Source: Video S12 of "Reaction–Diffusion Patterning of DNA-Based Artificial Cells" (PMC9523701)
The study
The authors build membraneless artificial cells, with no living material, from cholesterol-bearing four-way DNA junctions that self-assemble into porous, roughly spherical condensates 10–40 µm across. Each junction carries a single-stranded "base" strand, a binding site for complementary "patterning" strands added in solution. They test how strands of different lengths distribute within condensates.

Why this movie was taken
It is a single-strand case, a zoomed-in view of one condensate exposed to an excess of only the shortest patterning strand, p1 (16 nt), with no competing strand. Red is the Alexa 594 fluorophore on p1; the condensate itself has no other stated label. Single panel, confocal section. The printed clock runs from 2 min 25 s to 32 min 11 s, 23 frames, about 81 s apart if evenly spaced; recording began after a delay following strand addition. Scale bar 20 µm.

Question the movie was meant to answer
Where is p1 fluorescence found in the condensate, and does its distribution change over time?

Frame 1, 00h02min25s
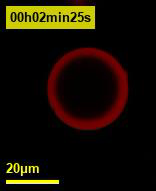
This artificial cell is a membraneless sponge of DNA. Four-way junctions are held together by their cholesterol groups in a porous network, and each junction displays a single-stranded base strand that can capture p1 from solution. Related cholesterol-tipped DNA junctions form frameworks whose pore size decides which molecules get in (PMC8631003). With no membrane to cross, p1 should enter by diffusing through the pores and hybridising to the base strands it meets. A 16-nt duplex is expected to be long-lived at room temperature, so each occupied site holds its strand while later arrivals must travel past it to reach free sites. The experiment asks how far and how fast this coupled diffusion and binding carries p1 inward when no longer strand competes for the sites.

At 2 min 25 s p1 has loaded only the periphery. It occupies a closed shell in a condensate about 31 µm across, while the core is nearly dark. The shell is about 3 µm thick on one flank and nearly 4 µm on the opposite one, so p1 enters from every side, but slightly faster on one. p1 is densest about 1–2 µm beneath the surface and thins steadily inward, so the shell is a gradient of occupancy and not a sharply bounded saturated layer. The surrounding solution looks dark although p1 is in excess, so the network must concentrate it strongly. One frame cannot exclude a static shell, for instance if the core were impenetrable or lacked accessible sites; inward movement would argue against that.

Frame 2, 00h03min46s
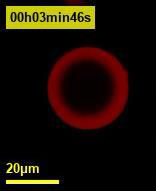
The p1 front has moved inward, which rules out the static shell left open in the first note: base strands deeper in the network are accessible, and p1 is reaching them. In 81 s the loaded shell thickened from about 3.7 to 5.2 µm on average, advancing on all sides, while the condensate's outer boundary stayed put, so the network is filling rather than swelling.

The outer zone also gained p1 as the shell deepened: fluorescence about 2 µm beneath the surface rose by roughly a tenth. Its base strands were therefore mostly but not fully occupied, and p1 was moving on to deeper sites before the outer ones were full. The front has become more gradual, its steep part widening from about 2 to 2.7 µm. Capture there is probably not instantaneous, or some bound p1 may be released and rebind further in; this movie cannot separate the two. The core remains almost empty. Yet if the section is near the equator, this shell already spans about 70% of the sphere's volume, so most base strands may lie within p1's reach.

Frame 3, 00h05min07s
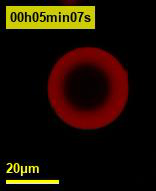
P1 keeps filling the network from the outside in. The loaded shell has deepened from about 5 to roughly 6.5 µm on average, and the unfilled core has shrunk to about 17–18 µm across while staying round. The core sits somewhat less than a micrometre off centre, so pores and base strands seem similarly available in every direction and supply was only slightly uneven. The outer boundary is unchanged, so p1 is still being accommodated without visible swelling.

The front advanced about as far as in the previous 81 s, but steady advance does not mean steady uptake. Each inner layer of a sphere holds fewer sites, so if sites are evenly spread and the section is near the equator, the filled volume rose only from about 70% to 80%, a smaller gain than before. Falling uptake is what a lengthening path through occupied network would produce, with the smaller inner layers offsetting the slower delivery. The front is also still broadening. The core's middle has crept up to about 5% of the rim's level, too little to tell a few early p1 strands from out-of-focus light.

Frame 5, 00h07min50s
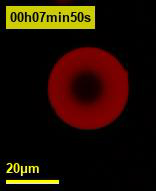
P1 is now closing in on the centre. The unfilled core has shrunk from about 17–18 to 12 µm across, still round, inside an unchanged outer boundary. If the section is near the equator, the filled volume has risen from roughly 80% to 94%, so most reachable base strands are probably occupied.

The front advanced 1.4–1.5 µm per 81 s, without stalling at depth. This fits a shrinking-core process limited by diffusion: each p1 must cross a longer occupied path, but each inner layer offers fewer free sites, so the front can keep its pace while total uptake falls. A sphere filled through a fixed surface barrier would instead gain equal volumes in equal times, and its front would have quickened throughout. A steady front alone is not proof, because strands entering other DNA condensates form a constant-speed front by swelling and loosening the material (PMC12373509). That front is ultrasharp; here there is no visible swelling and the front has more than doubled in width since the start, to about 4.5 µm.

The middle of the core has risen to about an eighth of the rim's level. Some strands have probably slipped ahead of the main front, consistent with imperfect capture or with release and rebinding, although out-of-focus light from the loaded network above and below could contribute.

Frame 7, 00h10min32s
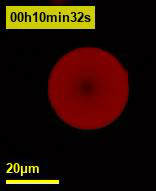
P1 has now reached the centre of the artificial cell, so no part of the network visible in this section is closed to it. The unfilled core shrank to about 8 µm across by 9 min 11 s, with its middle at about a fifth of the rim's level. Over the next 81 s the middle rose to roughly 55% of the rim's brightness, leaving a dip about 6 µm wide.

The front sped up as it converged, from 1.4–1.5 to 2 µm per 81 s, and then closed the last 4 µm within a single interval. This supports the shrinking-core picture: near the centre, free base strands become so few that even slow delivery through occupied network fills them quickly. Strands arriving from all sides also meet there, which helps explain the abrupt filling. Convergence would speed up other kinds of front too, so the acceleration alone does not settle the mechanism. Out-of-focus light alone is unlikely to explain so large a rise, because most of the surrounding network was already loaded.

The front, softening since the start, has become a shallow inward gradient, so the innermost sites are probably partly occupied. The outer boundary is unchanged, so loading still causes no visible swelling.

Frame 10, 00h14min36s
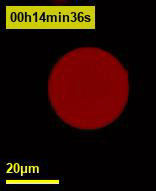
P1 has filled its remaining sites at the centre, and the artificial cell now looks evenly loaded from edge to core. Most of the central deficit disappeared within 81 s. The centre stood at 89% of the rim's level by 11 min 53 s, about 95% by 13 min 15 s and 97% by 14 min 36 s. This fast closure with a short tail is expected as the last free base strands are used up and the inward p1 gradient flattens.

The rim gained a few percent while the core caught up, so the centre filled with new p1 from solution rather than by draining the periphery. The even final level suggests that accessible base strands are spread uniformly through the network. The display is unlikely to hide a larger gradient, because condensates in the wider field settle at different brightness, some above this one. Bound strands may still exchange with free p1, but swapping identical labels would be invisible.

p1 alone therefore produces only a transient shell here. Competing longer strands do not by themselves make a lasting pattern either: in the companion three-strand movie p1 is driven inward and then lost from the condensate by about 42 min. With a stop strand added, the layered pattern persists for hours.

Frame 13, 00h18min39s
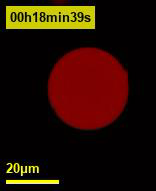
The artificial cell has settled into a plateau: p1 stays evenly distributed from edge to centre, with no visible change in level, pattern or size over these four minutes. The pause is informative because earlier, an interval this long was enough for the front to cross about 4 µm of network. If many accessible base strands were still empty, further filling should have shown.

The loaded state also holds. The rim does not dim, as it might if p1 were escaping into solution, and no shell or patch reappears, so p1 alone shows no tendency to sort itself within the network. This is what a near-saturated, uniform set of binding sites would give, with stable duplexes or with release balanced by recapture from the excess p1. Steady fluorescence cannot tell these apart, although mean p1 fluorescence drifts by less than 1%, which leaves little room for net gain or loss.

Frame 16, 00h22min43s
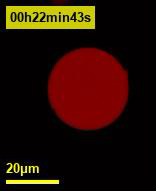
The artificial cell stays at its plateau, with p1 still evenly spread from edge to centre and no change beyond frame-to-frame flicker. The even state has now lasted about 8 minutes, as long as p1 took to go from a peripheral shell to the centre. A sizeable set of base strands that fill only slightly more slowly should have shown by now as a further rise. The centre has only closed its last 1–2% deficit against the rim, so the accessible sites probably behave as one population that is close to full.

The network also tolerates full loading. Its outline stays the same size and shape, with no sign of swelling, shrinkage or loss of material. In other condensates, built from long single strands, incoming complementary strands swell the material about fourfold (PMC12373509). Here, turning flexible base strands into stiffer, more charged p1 duplexes does not noticeably disturb the cholesterol contacts presumed to hold the junctions together.

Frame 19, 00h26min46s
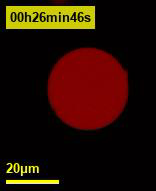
The artificial cell has not visibly changed over these four minutes. p1 still fills it evenly from edge to centre, and its outline is stable. The plateau has now lasted about 12 minutes, as long as p1 took from the first recorded shell to even loading. This strengthens the view that the early shell was a passing stage of delivery and that the even distribution is where p1 alone comes to rest.

The held signal also argues against substantial net loss of fluorescent p1, whether by escape into solution or by bleaching of its dye under repeated imaging. Mean fluorescence stays within about 1% of its level four minutes earlier, so either few strands are lost, or fresh p1 from the surrounding excess replaces them.

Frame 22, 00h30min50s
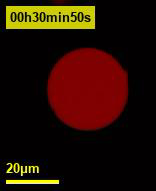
The artificial cell remains at rest: p1 fills it evenly from edge to centre, and the condensate's outline has not changed. The plateau has now lasted about 16 minutes, about a third longer than the 12 minutes p1 took from the first recorded shell to even loading. Over these four minutes the outer zone dims by about 2% while the centre holds its level, too little to read as escape of p1; slight focal drift or bleaching could explain it. For p1 alone, the pattern was therefore a travelling front that ended in uniform loading. Whether strands still exchange at this steady state cannot be seen.

One detail of the outline bears on the material. A small notch interrupts one flank, present since the start of the recording, and the wider view of the same field shows no neighbour touching there. Surface tension would be expected to smooth such a notch in a fluid droplet, so its persistence suggests a slowly rearranging, gel-like DNA network. Touching condensates elsewhere in that field, which stay as distinct spheres joined by narrow contacts, point the same way.

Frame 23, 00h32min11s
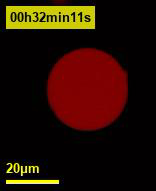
The artificial cell ends the recording at its plateau. Over these last 81 s p1 stays evenly spread from edge to centre, and neither its level nor the condensate's outline changes beyond flicker. The even state has now lasted about 17.5 minutes, roughly one and a half times the 12 minutes p1 took from the first recorded shell to even loading.

With p1 alone, then, the distribution changes from a peripheral shell to uniform loading and stays there. The shell was set by how fast strands were delivered and captured, not by a lasting preference for the rim. The rim now lies within about 2% of the centre. The network's accessible base strands are probably near saturation, though fluorescence without calibration cannot give the occupied fraction. The flank notch also persists beside open solution, which favours a gel-like network over a fluid droplet, although its shape alone is modest evidence.

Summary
The artificial cell is a membraneless, porous network of cholesterol-bearing DNA junctions, each displaying a base strand that can capture p1. Short p1 strands diffuse in through the pores and presumably hybridise to free base strands, so later arrivals must travel past occupied sites to load the interior. At 2 min 25 s p1 occupied only a shell about 3–4 µm thick in a condensate about 31 µm across. The front then moved inward from all sides by 1.4–1.5 µm per 81 s, broadening as the outer zone went on filling. The unfilled core had shrunk to about 12 µm by 7 min 50 s. The front then sped up, and the centre reached about 55% of the rim's level by 10 min 32 s and 97% by 14 min 36 s. Loading stayed even to within a few percent until 32 min 11 s, with no visible swelling, substantial loss of signal or re-sorting. The course fits diffusion-limited filling of a finite, uniformly spread set of sites.

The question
P1 is first found in a peripheral shell, then throughout the condensate, so its distribution clearly changes with time. The frame at 2 min 25 s shows the shell, 7 min 50 s the inward front around a small unfilled core, and 14 min 36 s uniform loading; 26 min 46 s and 32 min 11 s show that the uniform state lasts. The movie answers the question clearly for this condensate, and the wider view of the same field shows the same shell-to-even course in its neighbours. It answers the cause only partly: diffusion with capture is inferred, and bound p1 is not distinguished from free.

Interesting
1. The front kept its pace at depth and sped up near the centre. An ideal shrinking core limited by diffusion predicts nearly this course, whereas a fixed surface barrier, which would fill equal volumes in equal times, does not fit. I am fairly confident. Constant-speed fronts in other DNA condensates come with an ultrasharp edge and strong swelling (PMC12373509), neither seen here. In the wider field, centres were half-filled at about 3–5 min in condensates 6–8 µm in radius and 8–13 min in those of 14–16 µm. Time thus rises with size, but position in the field and contacts also matter. Varying p1 and base-strand density would test the model further.

2. The front softened as it advanced, its steep part widening from about 2 to 4.5 µm by 7 min 50 s. Either capture is not instantaneous, or bound p1 is released and rebinds further in; out-of-focus light may contribute. The softening is well supported, its cause is not. Bleaching a spot at the plateau, or chasing with p1 carrying another dye, would reveal exchange; mismatched strands should change the front's width.

3. The condensate held its size through full loading, and a small flank notch persisted with no neighbour touching it. In the wider field, touching condensates stayed as distinct spheres for the whole recording. The network is probably gel-like and able to absorb added charge and stiffness. The lack of visible swelling is well supported, gel-like behaviour moderately. Labelling the junctions and bleaching part of the network would test it.

